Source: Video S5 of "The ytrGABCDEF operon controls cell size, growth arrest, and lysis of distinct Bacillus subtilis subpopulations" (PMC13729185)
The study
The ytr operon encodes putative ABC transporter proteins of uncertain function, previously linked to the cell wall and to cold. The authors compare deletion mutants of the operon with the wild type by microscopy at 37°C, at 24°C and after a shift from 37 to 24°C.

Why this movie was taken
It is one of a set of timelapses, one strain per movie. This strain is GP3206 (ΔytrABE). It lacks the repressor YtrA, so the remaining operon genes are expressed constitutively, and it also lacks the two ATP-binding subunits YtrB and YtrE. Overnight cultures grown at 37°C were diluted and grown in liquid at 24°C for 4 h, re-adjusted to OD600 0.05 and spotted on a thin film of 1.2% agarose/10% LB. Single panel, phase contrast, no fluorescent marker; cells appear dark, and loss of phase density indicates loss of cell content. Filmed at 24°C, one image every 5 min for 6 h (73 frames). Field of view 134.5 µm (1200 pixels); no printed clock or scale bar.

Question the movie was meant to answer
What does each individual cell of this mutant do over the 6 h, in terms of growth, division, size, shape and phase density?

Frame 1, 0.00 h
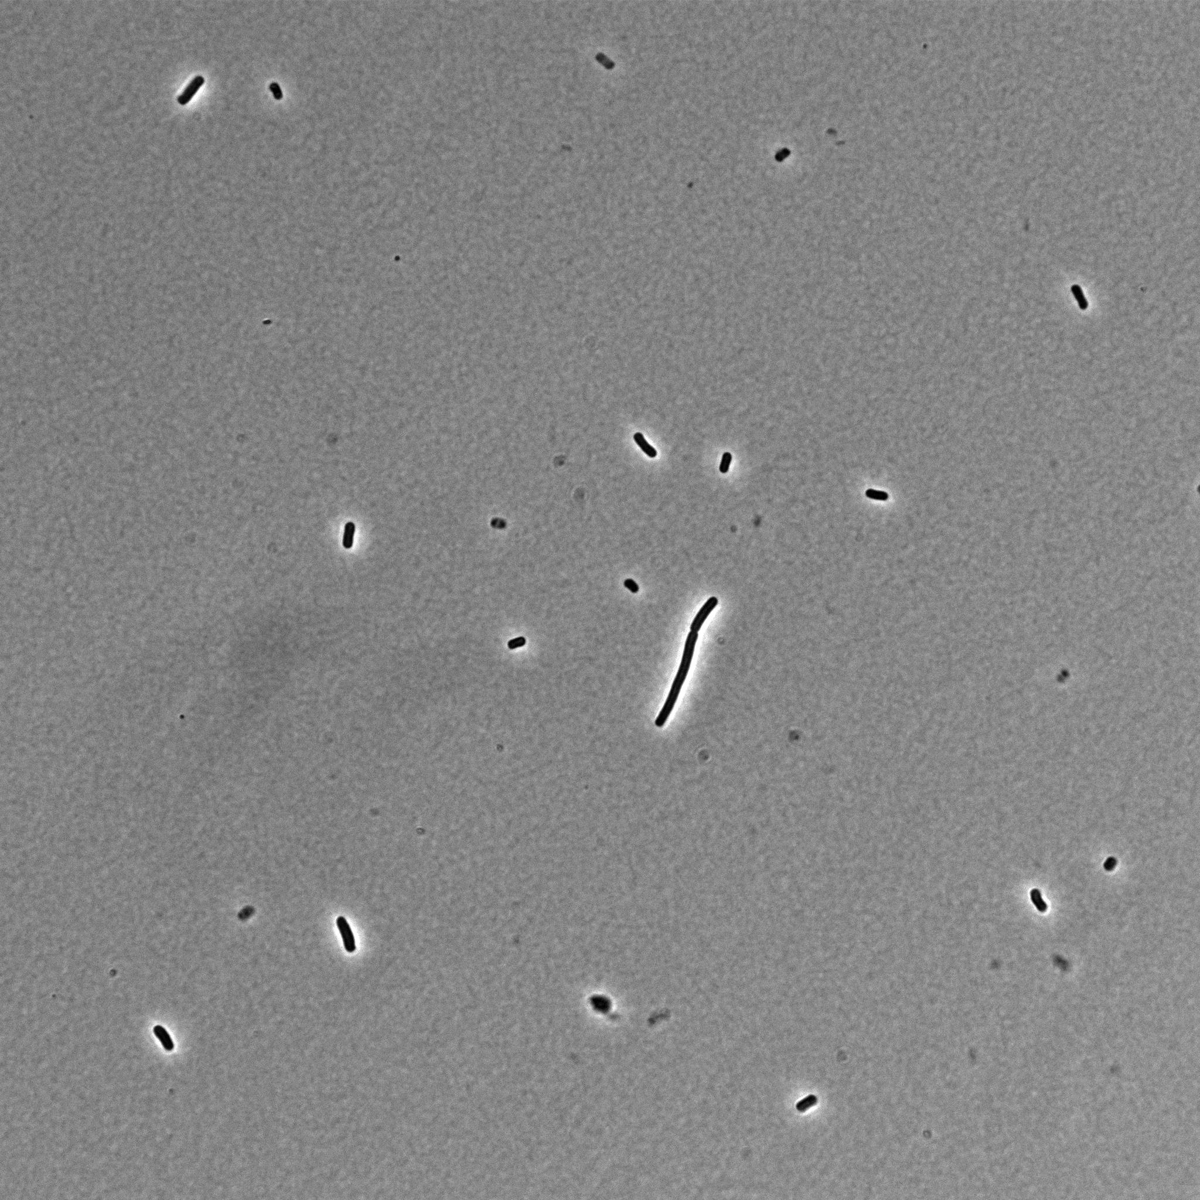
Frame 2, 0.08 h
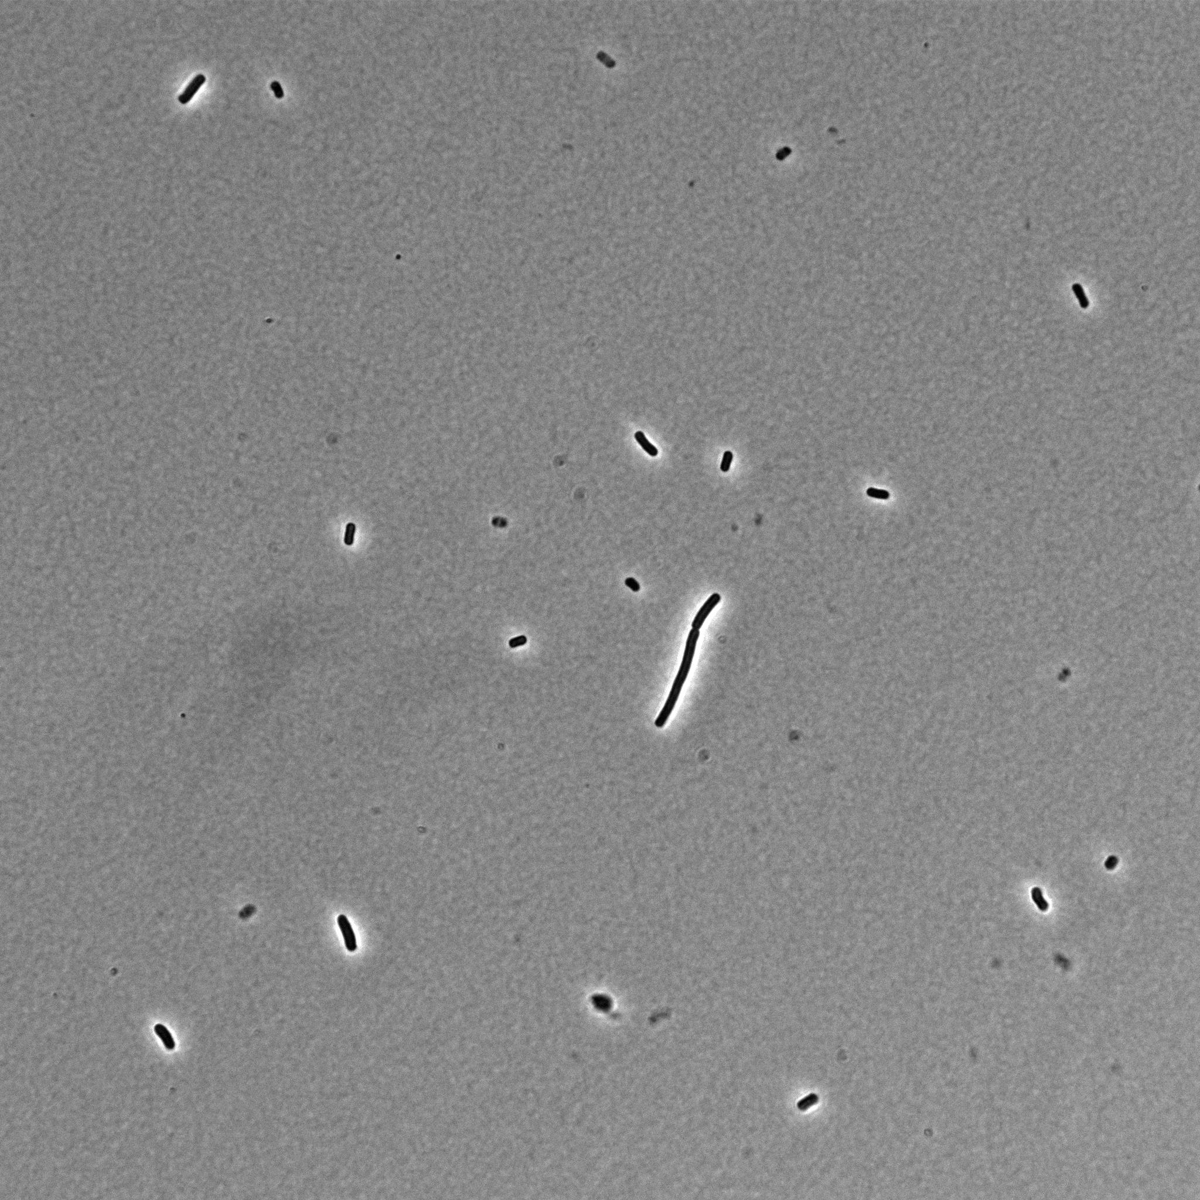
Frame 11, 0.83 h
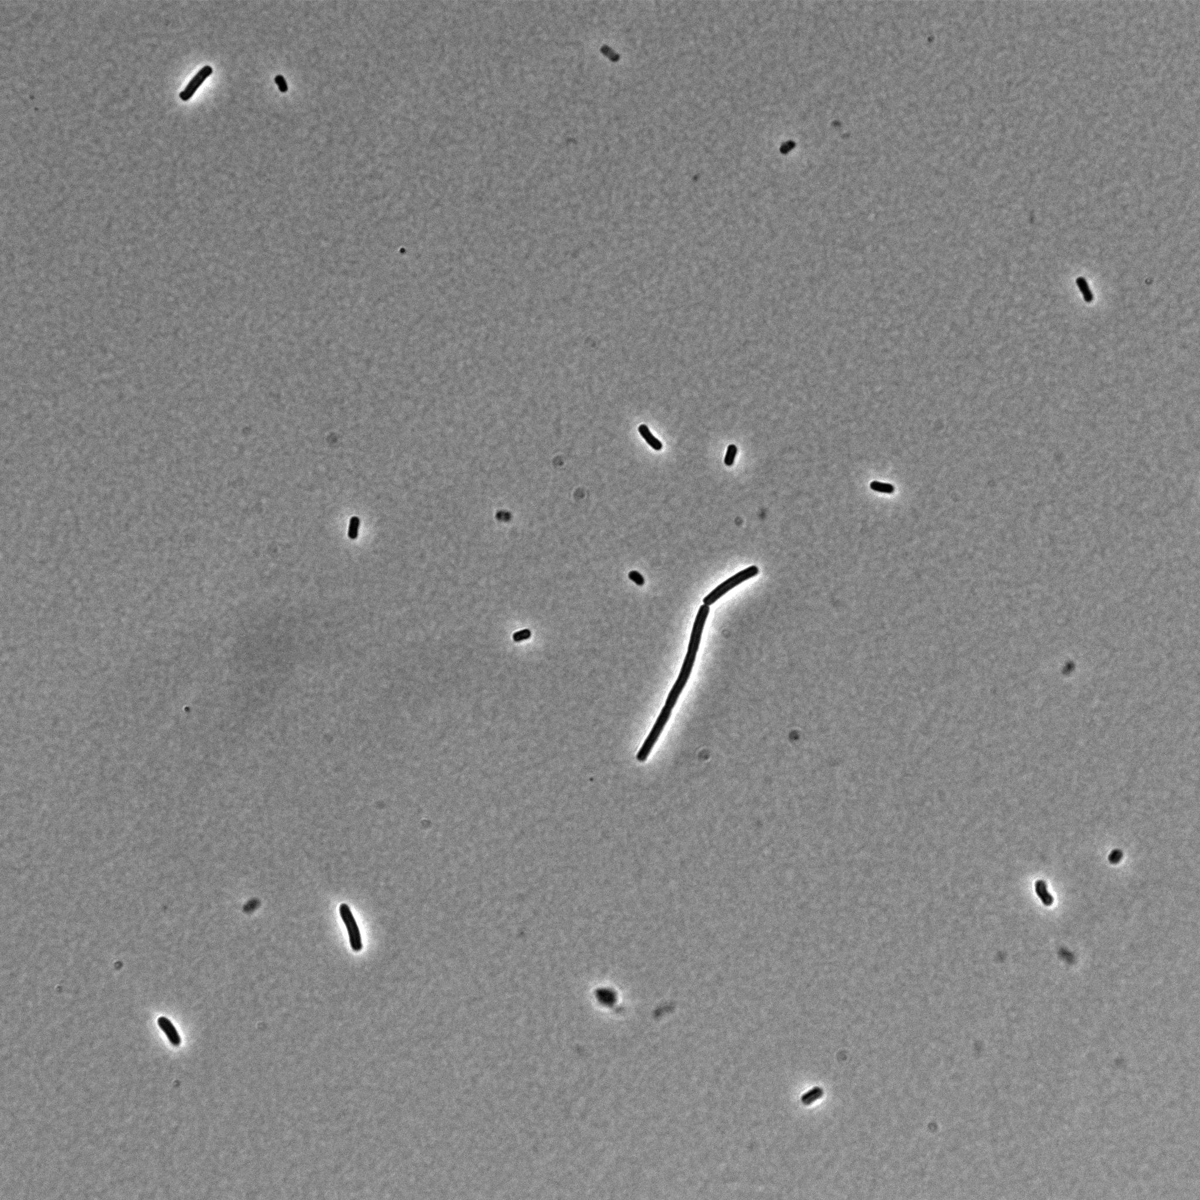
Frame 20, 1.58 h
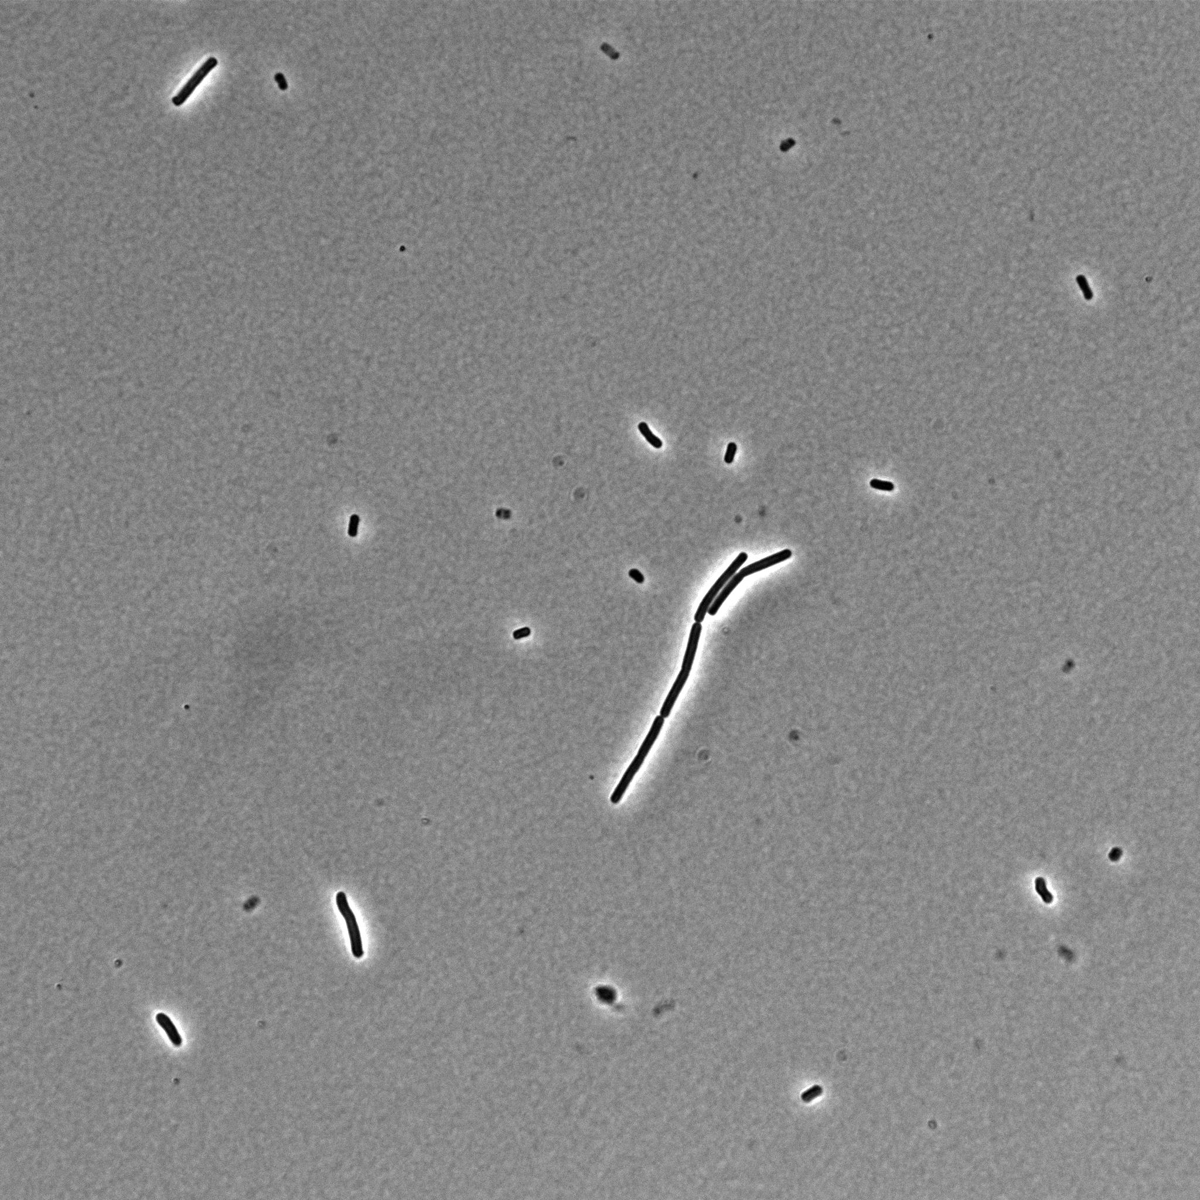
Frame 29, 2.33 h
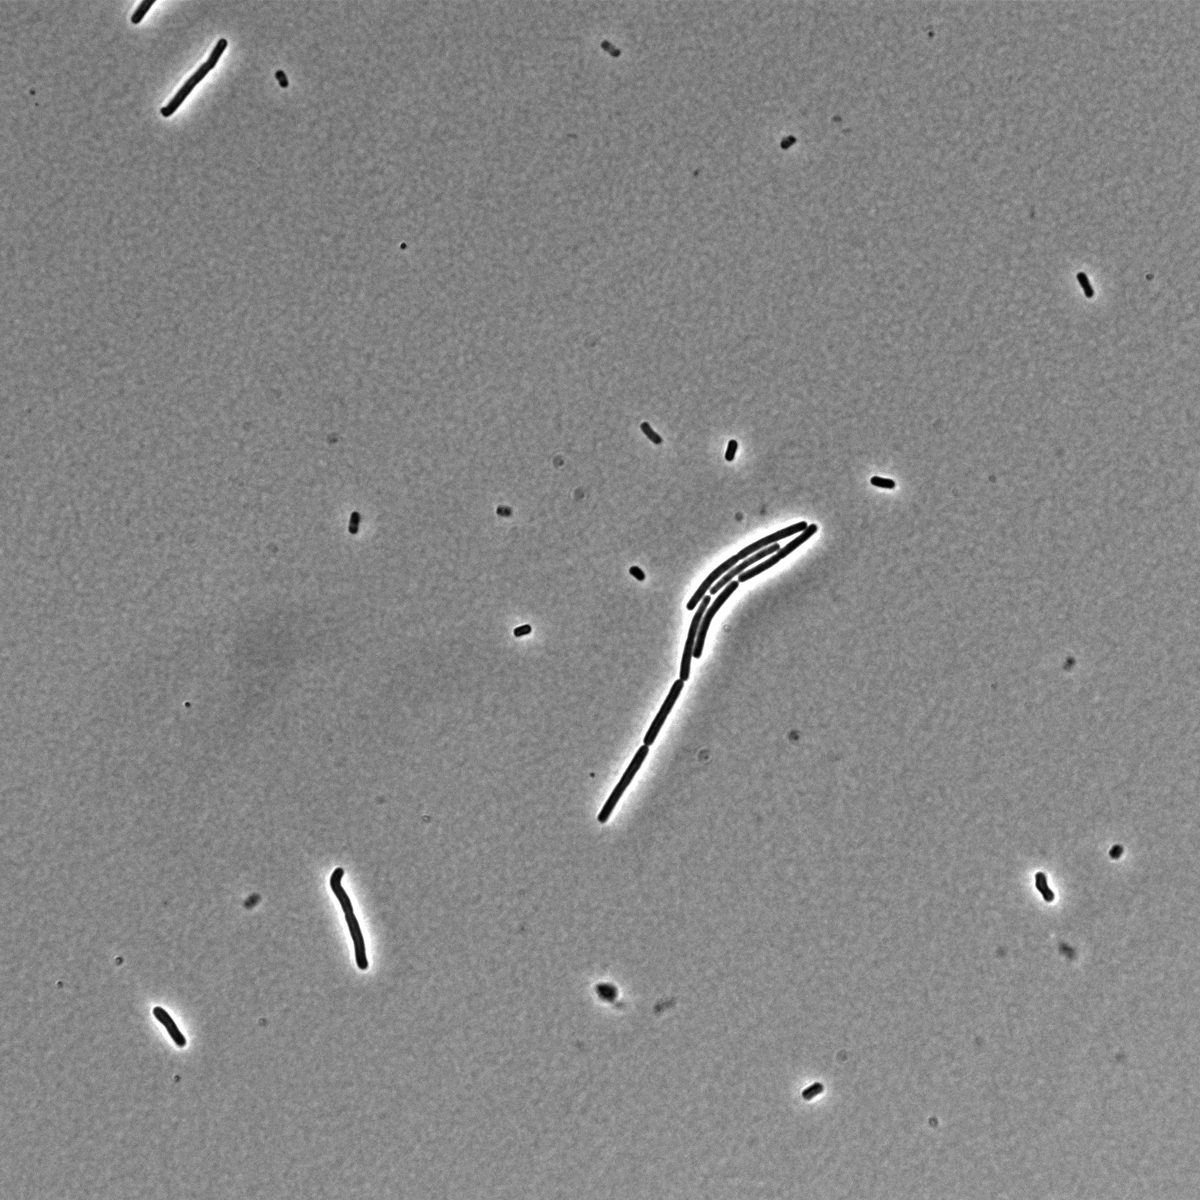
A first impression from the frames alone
All-or-none split: about two-thirds of dense founders never grow while the others reach normal fast growth. Seen: of 16 initially dense rods or chains, 5 grow and 11 stay at about 1.5-3.5 µm for 6 h on the same agarose, some within micrometres of growing cells. Growers approach a common doubling time of about 50-55 min. Only one rod, the bent one, spends long at intermediate rates. Inference: the defect looks like a threshold in restarting growth rather than a slower growth rate shared by all cells. Short founders were also the likely non-growers, so size or the last pre-culture division may set fate. The notes report no such class of dense arrested rods in the wild-type movie, but only one field per strain is available.

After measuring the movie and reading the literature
Small mutant bacteria stay arrested beside growing siblings
In one field of this mutant, 11 of 16 initially dense cells or chains never grow in 6 hours while 5 form colonies, but about half of the arrested cells lose density and the growing single cells speed up gradually as wild-type cells do; the paper already reports these non-growing, lysis-prone small cells.

The first reader claimed an all-or-none split in growth. Tests that would decide its cause, such as viability at the start, regrowth in fresh medium and replicate fields, cannot be run from these movies, so only behaviour is reported here.

The count is right: of 16 dense founders in frame 1, 5 grow and 11 do not. Nine of the 11 change area by less than 0.05 doublings per hour; the other two carry density-loss steps. The same segmentation follows growers.

Two parts of the description fail. About half of the non-growers do not stay dense: two pale abruptly at frames 24 and 29-30, one fades, and two pale at frames 59 and 68 as a growing chain reaches them; five remain dark. And growth is graded: all 4 single-rod founders begin at roughly 138-420 min per doubling and reach about 49-64 min, while the chain is fast from the start. Six wild-type founders also speed up initially, so this looks like ordinary lag. A sharp threshold is not shown; a broad spread of lags plus a dying class fits equally well.

Controls, one field each, support a mutant phenotype. None of about 18 dense wild-type founders is arrested. ΔytrAB has almost no growers, ΔytrACD none, ΔytrAE is mixed, and the whole-operon deletion has one or two arrested short rods. In ΔytrAB normal-length rods and chains are arrested too, so shortness is not required. In this movie non-growers are shorter, but lengths overlap (p=0.018 without the chain).

Local conditions fail as the explanation for one cell. An arrested rod joined a colony tip at frame 38 and was carried for three hours; it measured 2.5-2.8 µm through frame 66 and stayed dark. Whether the dark survivors are dormant or dead cannot be told.

The paper owns this result. Its title names growth arrest and lysis of subpopulations, its text says that small cells do not grow and eventually lyse in the double and triple mutants, and Fig. S11A-C shows ΔytrABE cells doing so, apparently two from this very movie. Figs. S9 and S10 mark the same cells at 24°C and after the shift. Its discussion already raises a bimodal threshold, and a companion paper restates the subpopulation. What I did not find in the text is the growing fraction and per-founder rates. These are refinements. Density loss on contact, in 2 of 4 arrested rods reached, is a small-number lead, not a finding.

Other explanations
1. Very long lag, cut off at 6 h: possible for the 5 cells still dense. For: single-rod growers start at about 138-420 min per doubling. Against: no drift toward growth in the dense non-growers. About 15% as the main account.

2. Dead or damaged though dense at frame 1: likely for some. For: about five of 11 pale or fade; the paper reports strong Nile red and DAPI staining of small cells, often seen in lysing cells. Against: abrupt loss hours into filming implies intact envelopes until then. Untested without a viability dye; overlaps the paper's own account.

3. Poor local agarose or nutrients: about 3%. Against: growers and non-growers are intermingled, and rod 876 stays arrested on the colony tip.

4. Contamination: about 2%. The authors suspected it, re-streaked, and saw small cells return in the same strains.

5. Focus, drift or threshold artefact: under 2%. Drift is small and smooth (within about 13 px) and outlines stay sharp.

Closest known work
PMC13729185 (source; opened): nearest. Same strain, movie and phenomenon: non-growing small cells that lyse. What is left is only per-founder numbers: 11 of 16 arrested, gradual speed-up in 4 of 4 single-rod growers, and one rod arrested through 3 h of contact.

PMC13729164 (companion YtrG paper; passages opened): restates the subpopulation, finds it in ΔytrG, very clear on dilution from stationary culture, especially with a temperature shift; proposes small cells as possible survivors that resume growth later. Different strain and mechanism.

PMC4822139 (E. coli growth-resumption memory; search abstract only): isogenic cells resume growth at different times. No ytr or lysis.

PMC4366234 (B. subtilis growth-rate heterogeneity through AbrB; abstract only): different cause.

PMC12772383 (ytr and antibiotic stress; abstract only): same operon, different question.

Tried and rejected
Automatic tracking after contact picks up neighbouring colony cells (late values of 876, 516, 630), so these were read by eye, and 876 was re-measured with seeded, variable thresholds. At a matched -75 to -110 threshold its pre-contact length is 2.64-2.82 µm, so the apparent fall from 2.94 µm is a threshold effect. The idea that 876 resumes growth on the colony was tested and rejected; the elongating hook is another cell. The idea that gradual speed-up is mutant-specific was tested and rejected: wild-type founders do it too. The WT ratio of 0.88 at (783,1142) is a chain segmenting into pieces; it visibly grows. Fixed optical dirt, such as (359,695) and (175,339), recurs across movies and was excluded.

